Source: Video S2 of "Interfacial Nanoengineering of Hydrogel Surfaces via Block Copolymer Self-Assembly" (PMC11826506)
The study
The authors attach poly(glycidyl ether) (PGE) brushes, a temperature-responsive polymer, to the surface of thin hydrogel films using UV light, and test how the coated gels interact with proteins and cells.

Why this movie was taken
It is part of a functional test of the temperature response of the brush layer. Human dermal fibroblasts (HDFs) were grown to confluency within 24 h at 37 °C on a culture dish coated with a poly(hydroxypropyl acrylate) gel carrying the densest PGE brushes (bilayer B4). The dish was then placed at room temperature, in its culture medium, without enzyme treatment. The images appear to be phase contrast, in greyscale, with no fluorescent marker. Single panel. Frame interval, the time since cooling began and scale are not given.

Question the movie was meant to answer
How does the fibroblast layer in the inner area of the dish behave after the temperature is lowered, and how does any change vary across the field over time?

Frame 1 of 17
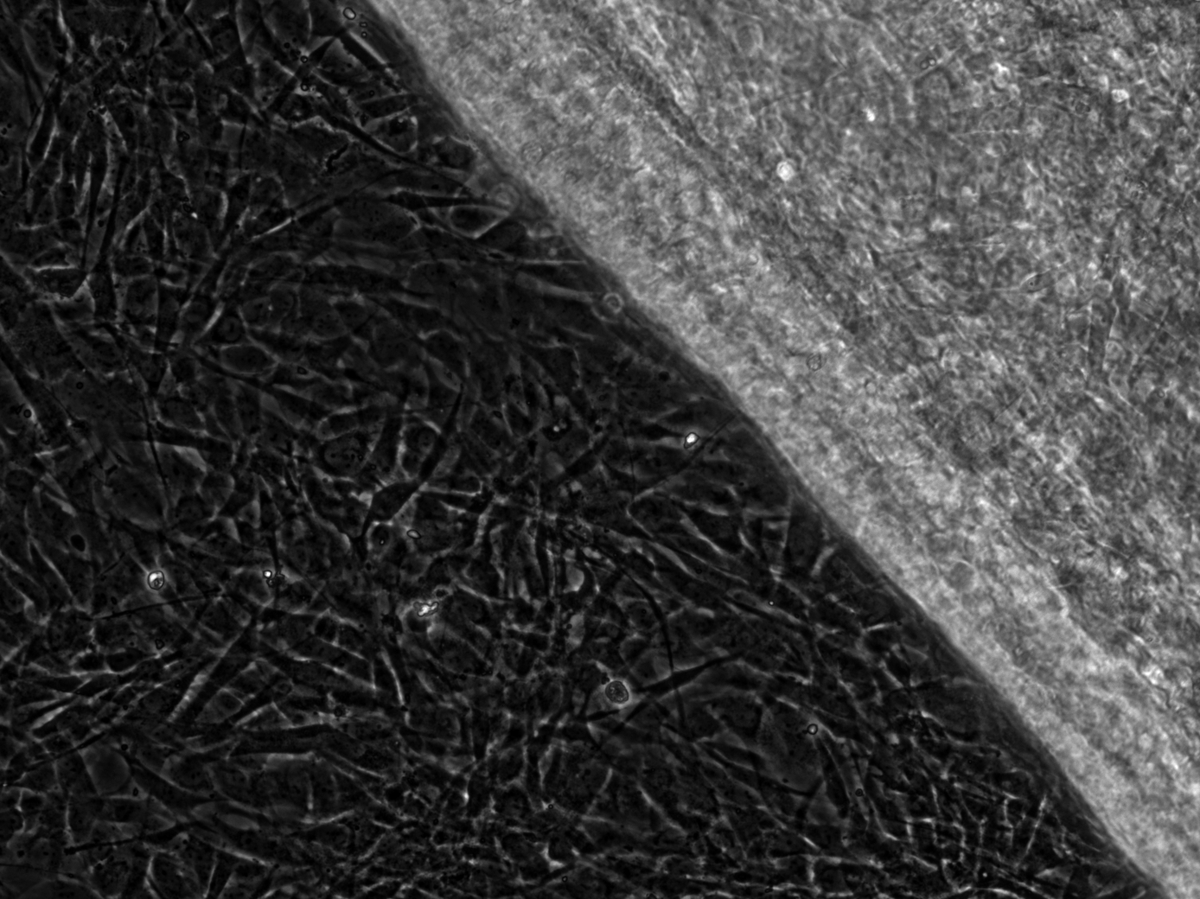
Human dermal fibroblasts form a confluent sheet here, bound to one another by cell–cell contacts and their secreted matrix, and to the dish through integrins gripping proteins adsorbed on the PGE brush. In related thermoresponsive coatings, chains are collapsed and relatively dehydrated at 37 °C, which permits protein adsorption and spreading; on cooling they hydrate and swell, loosening the protein layer that anchors the cells. Because no enzyme is used, junctions and matrix should survive, and actomyosin tension, no longer resisted by the substrate, can pull the layer off as a unit. The movie tests whether, and in what pattern, this happens.

The layer is already in two states. On one side, fibroblasts remain flat, elongated and locally aligned, with thin processes and nuclei still in focus, so they are probably still attached. Across a sharp, smooth boundary, the tissue is bright, grainy and blurred, with single-cell outlines mostly lost and a crease running roughly parallel to the edge. This is probably sheet that has already released, contracted and thickened, or folded over its neighbours. A fixed edge in the gel could also produce such a line; movement of the boundary would argue against that. Few cells are rounded, so individual cell-by-cell release is not dominant.

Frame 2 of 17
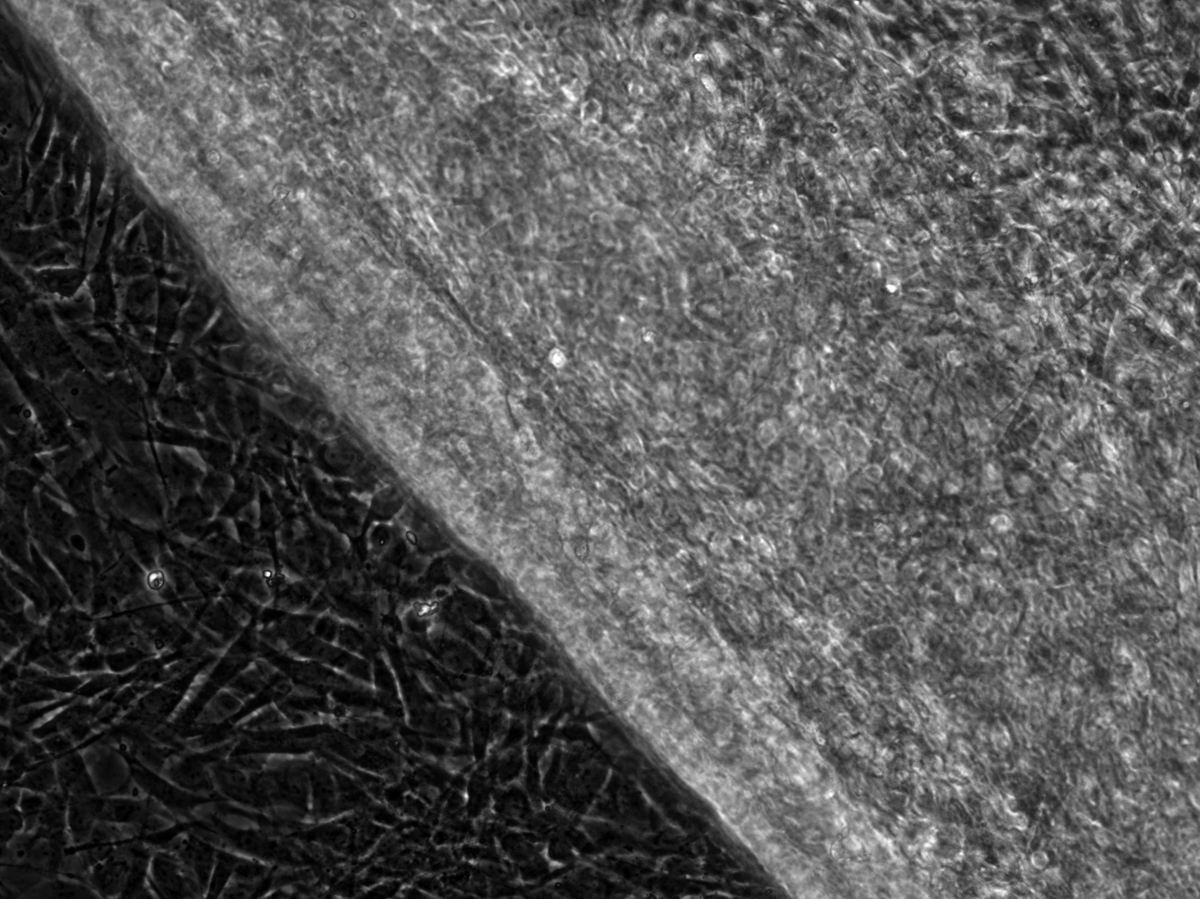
The released fibroblast sheet is travelling as one cohesive piece over neighbours that are still attached, which rules out the fixed gel edge I raised earlier. Rounded cells riding on the sheet, the crease and the smooth margin all advance together by a similar distance, so cell–cell junctions and matrix must be holding the tissue together. Ahead of the margin, the flat fibroblasts keep their positions and shapes almost up to the edge, so they are not visibly dragged or rounding up before it reaches them.

If the margin were a peeling line lifting these cells, tissue already released should not keep pace with it. The movement better fits the free edge of a flap folding back over the attached layer. Its thickness and blur would then come from stacked tissue, with covered cells possibly still adherent underneath. Contractile tension in the released sheet, no longer resisted by the hydrated brush, probably drives the folding, though medium flow could contribute.

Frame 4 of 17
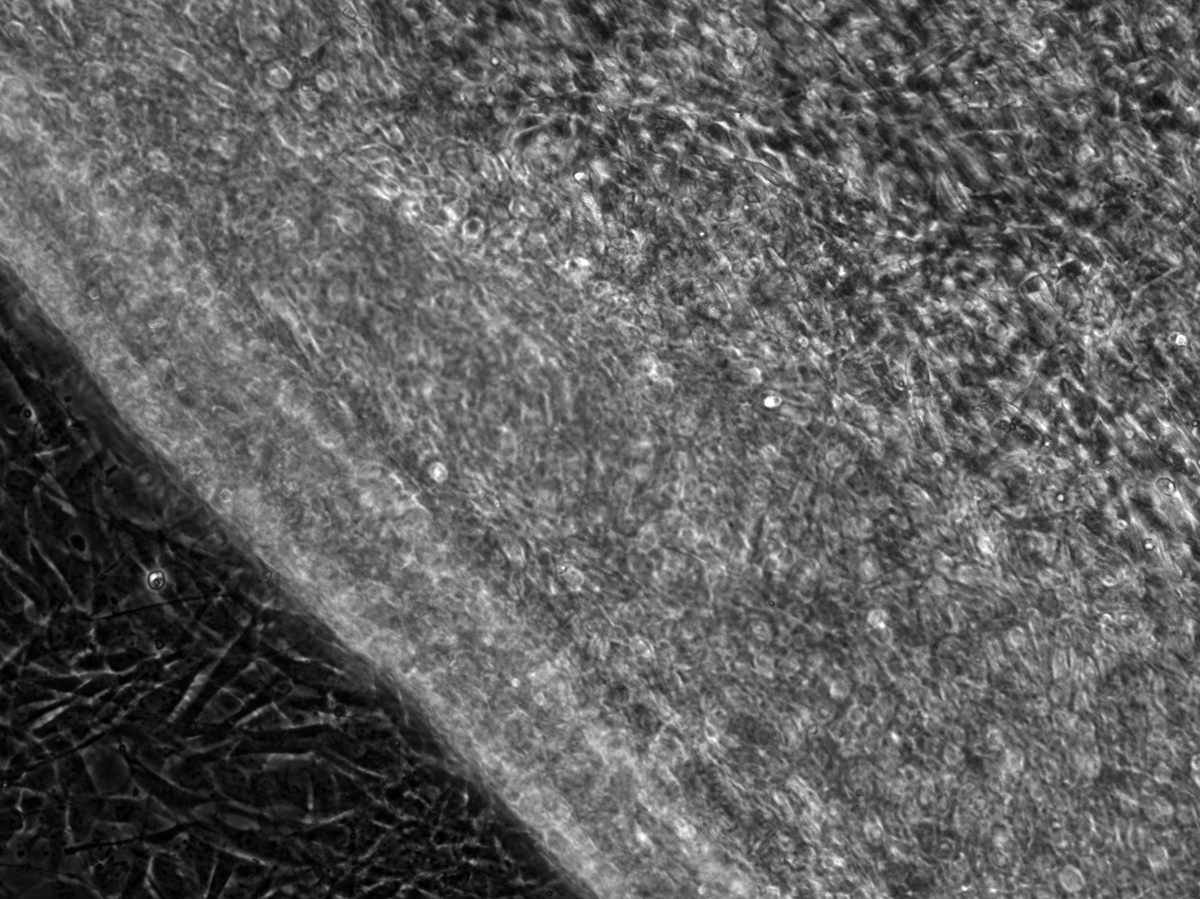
The released fibroblast tissue keeps sliding over the attached layer, but in much shorter steps: if frames are evenly spaced, each of the last two steps is less than a third of the one before them, and the heading swings by about 20 degrees between them. The margin and the rounded cells riding on the sheet still travel together, so junctions and matrix hold. The sheet also shrinks as it goes. Its area falls by about 2% per frame, more along the axis running across the field's short side, while the attached layer keeps its size. Tension stored in the tissue is therefore probably being released, but local shortening this slight and this steady cannot by itself explain steps that vary so much. Most of the travel must come from a pull at a fold or attachment outside the field, or from medium flow.

Ahead of the margin, elongated fibroblasts hold position until they are covered, so their adhesions still resist release at this temperature and time. Detachment is thus uneven across the dish, perhaps because brush hydration, cooling or matrix anchorage differs locally. Behind the margin, more tissue with coarser, aligned texture has moved into view with the sheet; it may be less heavily stacked or at another height. Whether covered cells have released cannot be seen.

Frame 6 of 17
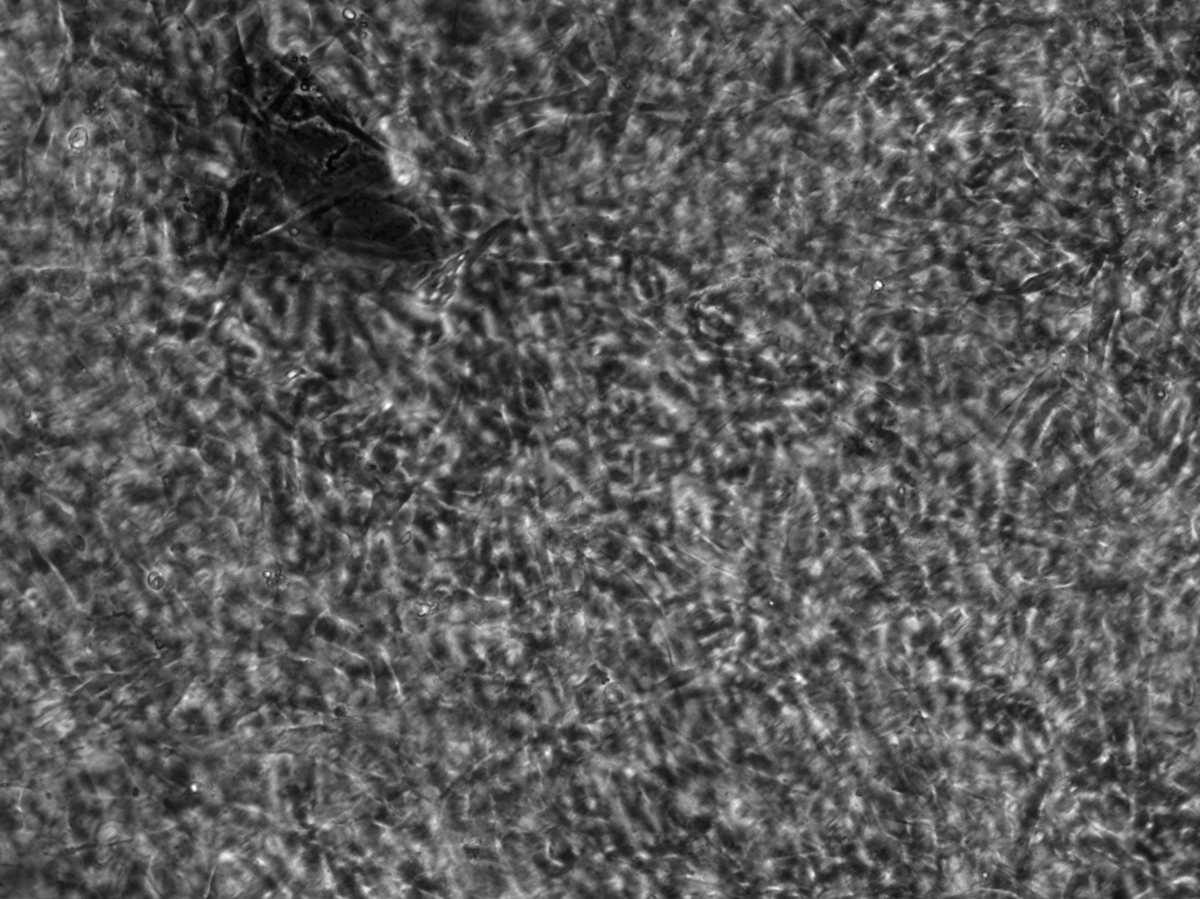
The released sheet has slid on until its leading margin has left the field, and the fibroblasts beneath it have stayed in place. It is also moving far faster: if frames are evenly spaced, its latest step spans over half the field's width, about nine times the short steps seen two frames earlier. A rounded cell and several fine features of the attached layer, exposed earlier, are now visible through the overlying tissue at unchanged positions. At least these covered cells have therefore not been carried off; their anchorage still holds while the released tissue glides over them with little sign of dragging them along.

The trailing tissue is coarser and more translucent than the dense margin, probably because fewer cell layers are stacked there. It contains an angular gap, through which flat fibroblasts appear sharp, with elongated cells along its rim. The sheet's step is large enough that this part of it lay outside the field one frame earlier, so the gap was carried in with it; when the tissue tore or thinned there cannot be seen. Cohesion is therefore strong but incomplete. The moving tissue loses about 3% of its area in the latest step, so slight shrinkage continues. A folded flap and a drifting sheet from elsewhere both remain possible.

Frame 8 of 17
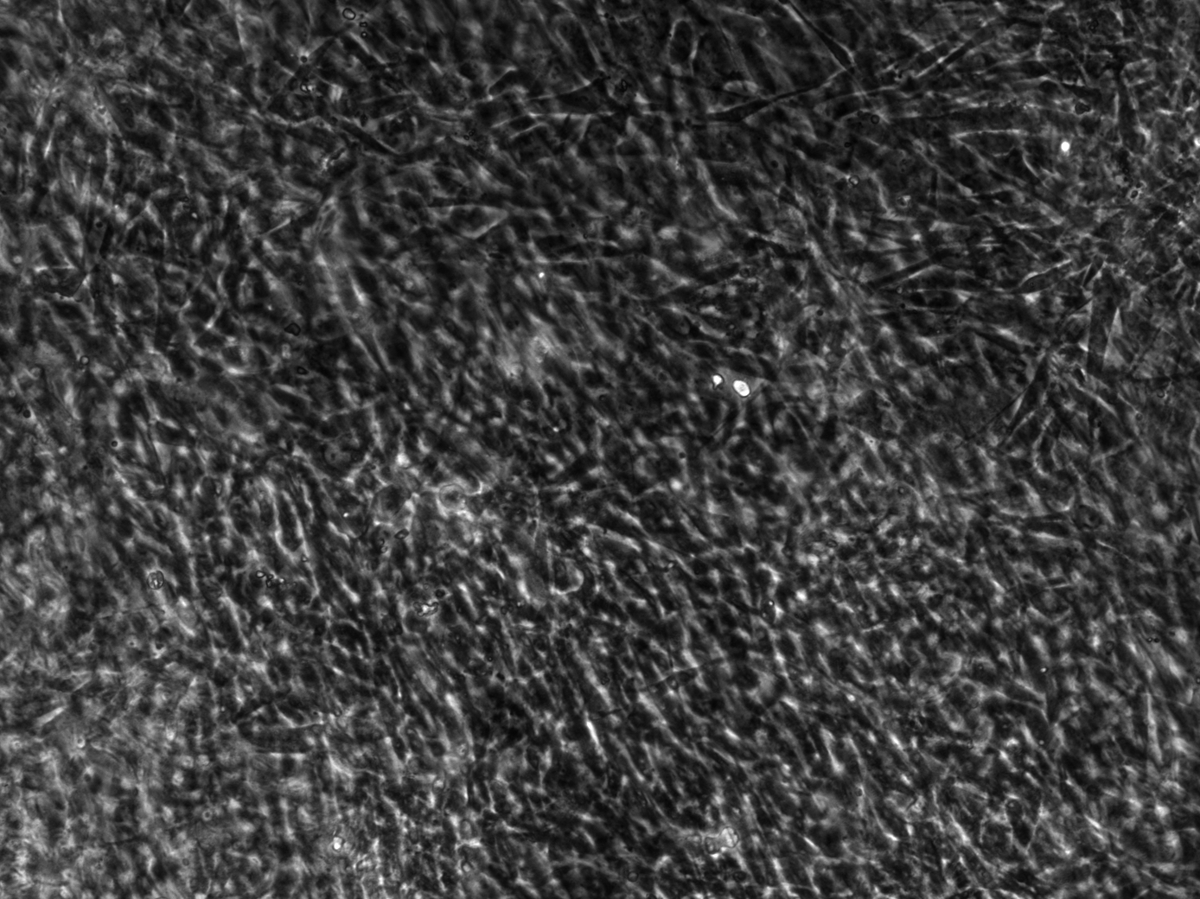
The released sheet keeps gliding over fibroblasts that remain anchored, still covering about half the field's width or more per frame but now slightly slower with each step. Its gap has left view, carried out with the surrounding tissue rather than closed. Yet a fine dark structure and nearby process exposed inside the gap remain in place beneath the new tissue, and the elongated, fan-like cells farther along the attached layer also hold position. The lower layer's adhesions therefore still withstand cooling and whatever drag the passing sheet exerts.

The tissue overhead is now more translucent and less grainy, with long parallel streaks of cells, especially away from the fan-like group. It is probably thinner or lies closer to the attached layer than the dense leading part, though focus could contribute. Confluent fibroblasts commonly align with one another, so retained order here suggests that junctions and matrix stayed largely intact after release. The moving tissue turns by about 2 degrees per frame and loses 4–5% of its area, shrinking along both axes, while the anchored cells below do not change size. Freed from the substrate, the sheet is thus probably contracting as it travels, as detached fibroblast layers do elsewhere (PMC13274700), but carriage by some outside pull or flow still accounts for nearly all its displacement.

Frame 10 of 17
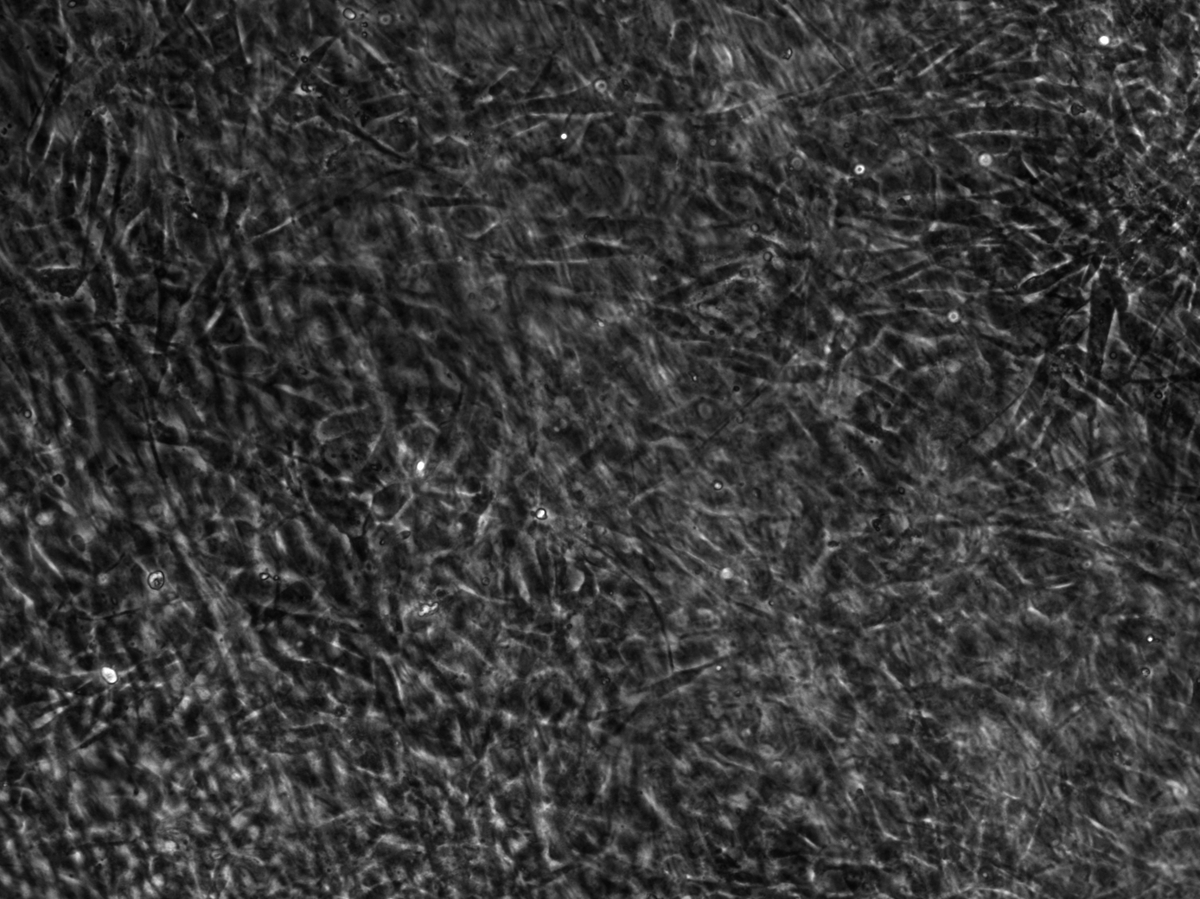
The released sheet is still sliding over the anchored fibroblasts, but more slowly if frames are evenly spaced. Two bright, rounded cells riding on it travel along nearly the same path, and their second step is about a quarter shorter than the first, in line with the tissue around them. Their separation shrinks by less than a tenth, and the whole moving layer shows the same trend: its area falls by nearly 5% per frame and it turns by less than 2 degrees, so the tissue is mostly carried as a unit while contracting steadily. Turning alone would not bring the cells closer, and tilting would hardly shorten both axes together. Shrinkage goes on at the same rate while the travel slows, so local contraction probably does not set the gliding speed.

Beneath, rounded cells and fine processes of the attached layer keep their places, and the fan-like group stands out more clearly. The tissue now overhead is fainter and finely streaked across much of the field, while coarser grain persists toward the side the sheet is heading. Probably a thinner trailing region has arrived, or the sheet has lifted farther out of focus. The lower layer shows no release, so cooling has not yet freed these cells.

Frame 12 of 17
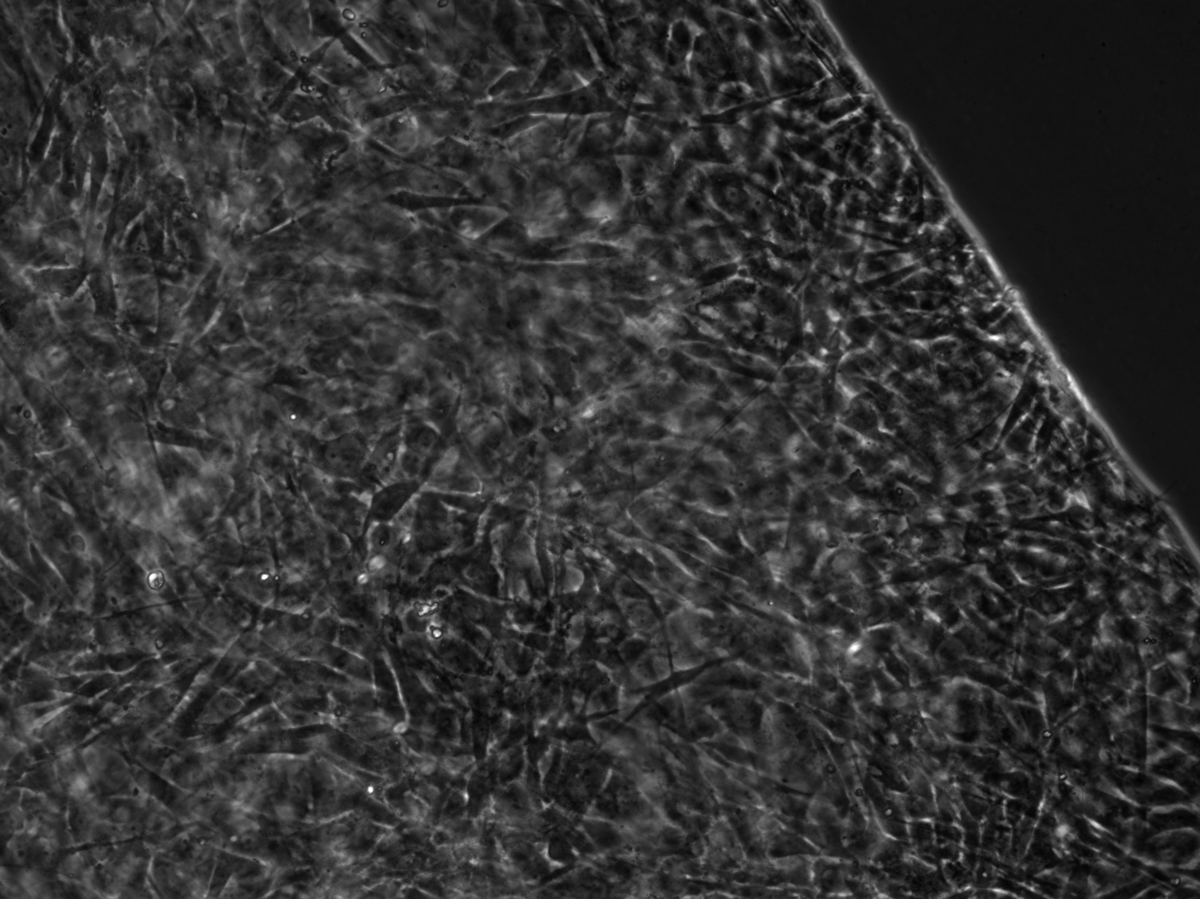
The fibroblast layer is now detaching within the field, and this looks like a sheet folding back on itself. Beyond a smooth, bright margin about a tenth of the field is bare dish, and the centre of the fan-like group, anchored one frame earlier, is gone. Cells now hold only ahead of the margin: elongated fibroblasts beside it have shifted in the margin's direction of travel by at most about half a rounded-cell diameter, and rounded cells farther away keep their places.

The bare dish lies on the side the overlying sheet has been coming from. The trailing edge of a separate drifting sheet should have uncovered attached cells, so a fold is more likely: the moving tissue is probably the same monolayer turned over, with the margin as its peeling line. The coarse, sharper band along it fits two layers meeting near one height. The overlying tissue, which had slowed to about a tenth of the field's width in the previous step, probably jumped by about half a width as the margin came into view, so gliding overhead and peeling below seem to proceed in bursts. Pull from the flap, through intact junctions and matrix, probably frees cells whose grip the hydrated brush has weakened. No intact cells are visible on the bare area, so release there is nearly complete.

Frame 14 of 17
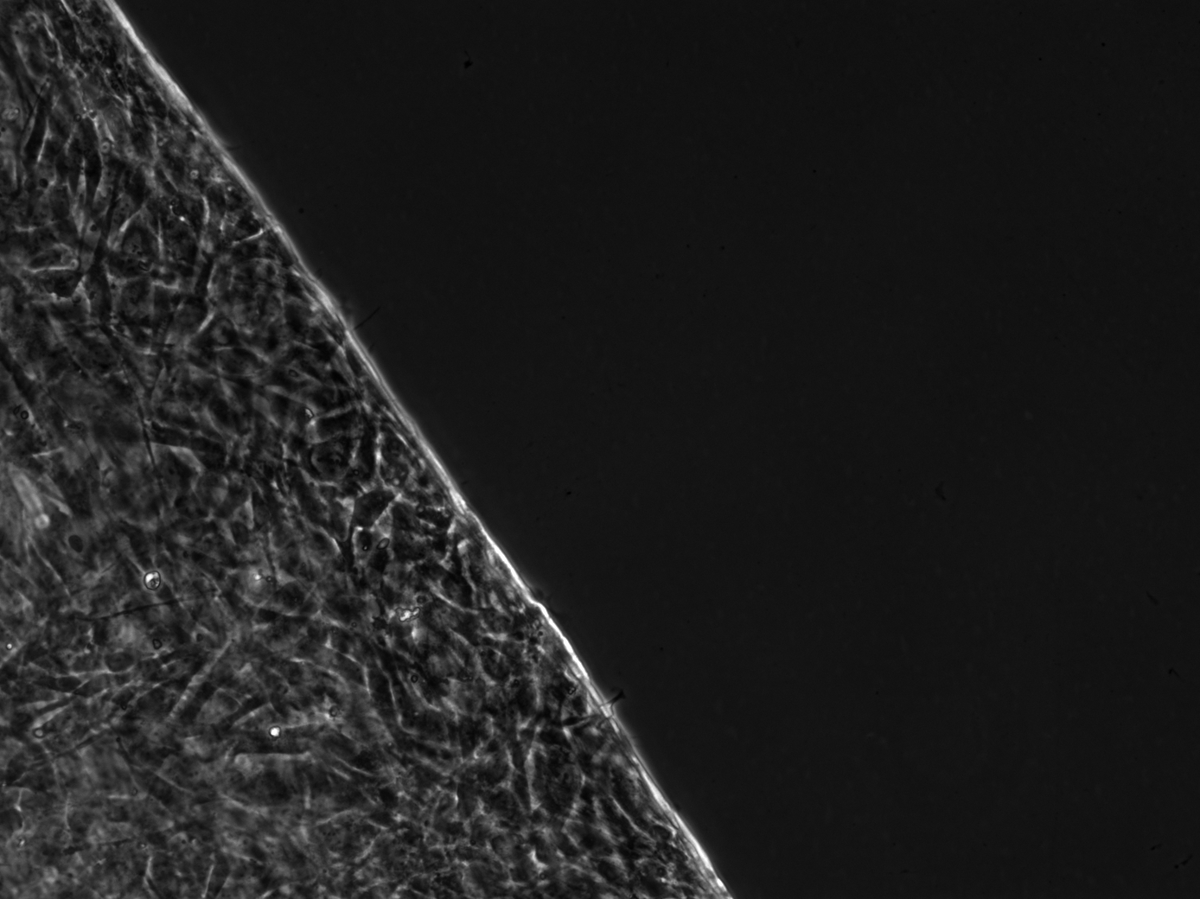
The fibroblast layer is now peeling off along a moving front, leaving nearly two-thirds of the field bare, up from about a tenth. The front crossed by roughly equal steps if frames are evenly spaced, pivoting slightly, and stayed nearly straight. Adhesion is therefore probably fairly uniform here, and junctions and matrix pass the pull from cell to cell. In the first of these steps the overlying tissue moved the same way about one and a half times as far as the front. A monolayer turned over on itself should do this: its flap would travel up to twice as far as the peel line, less if it contracts, and it was losing about a tenth of its area. That strengthens the fold I inferred earlier.

Ahead of the front, attached cells shift in the peeling direction by about one rounded-cell diameter close to the line, and by about a tenth of that a third of a field width away, so the sheet strains mainly near the peel line. Hydrated brushes probably weaken adhesion, and local pull completes release. Whether contraction, flap weight or medium flow supplies that pull remains open. At one end of the front, long dark strands first reached back over the bare dish; once it moved on, small dark remnants stayed fixed along their former paths, while shorter projections remain at the fold. They are probably stretched processes or matrix tethers that broke, leaving bits of matrix or membrane on the dish. No intact fibroblasts are left behind; whether adsorbed matrix proteins also came off cannot be seen.

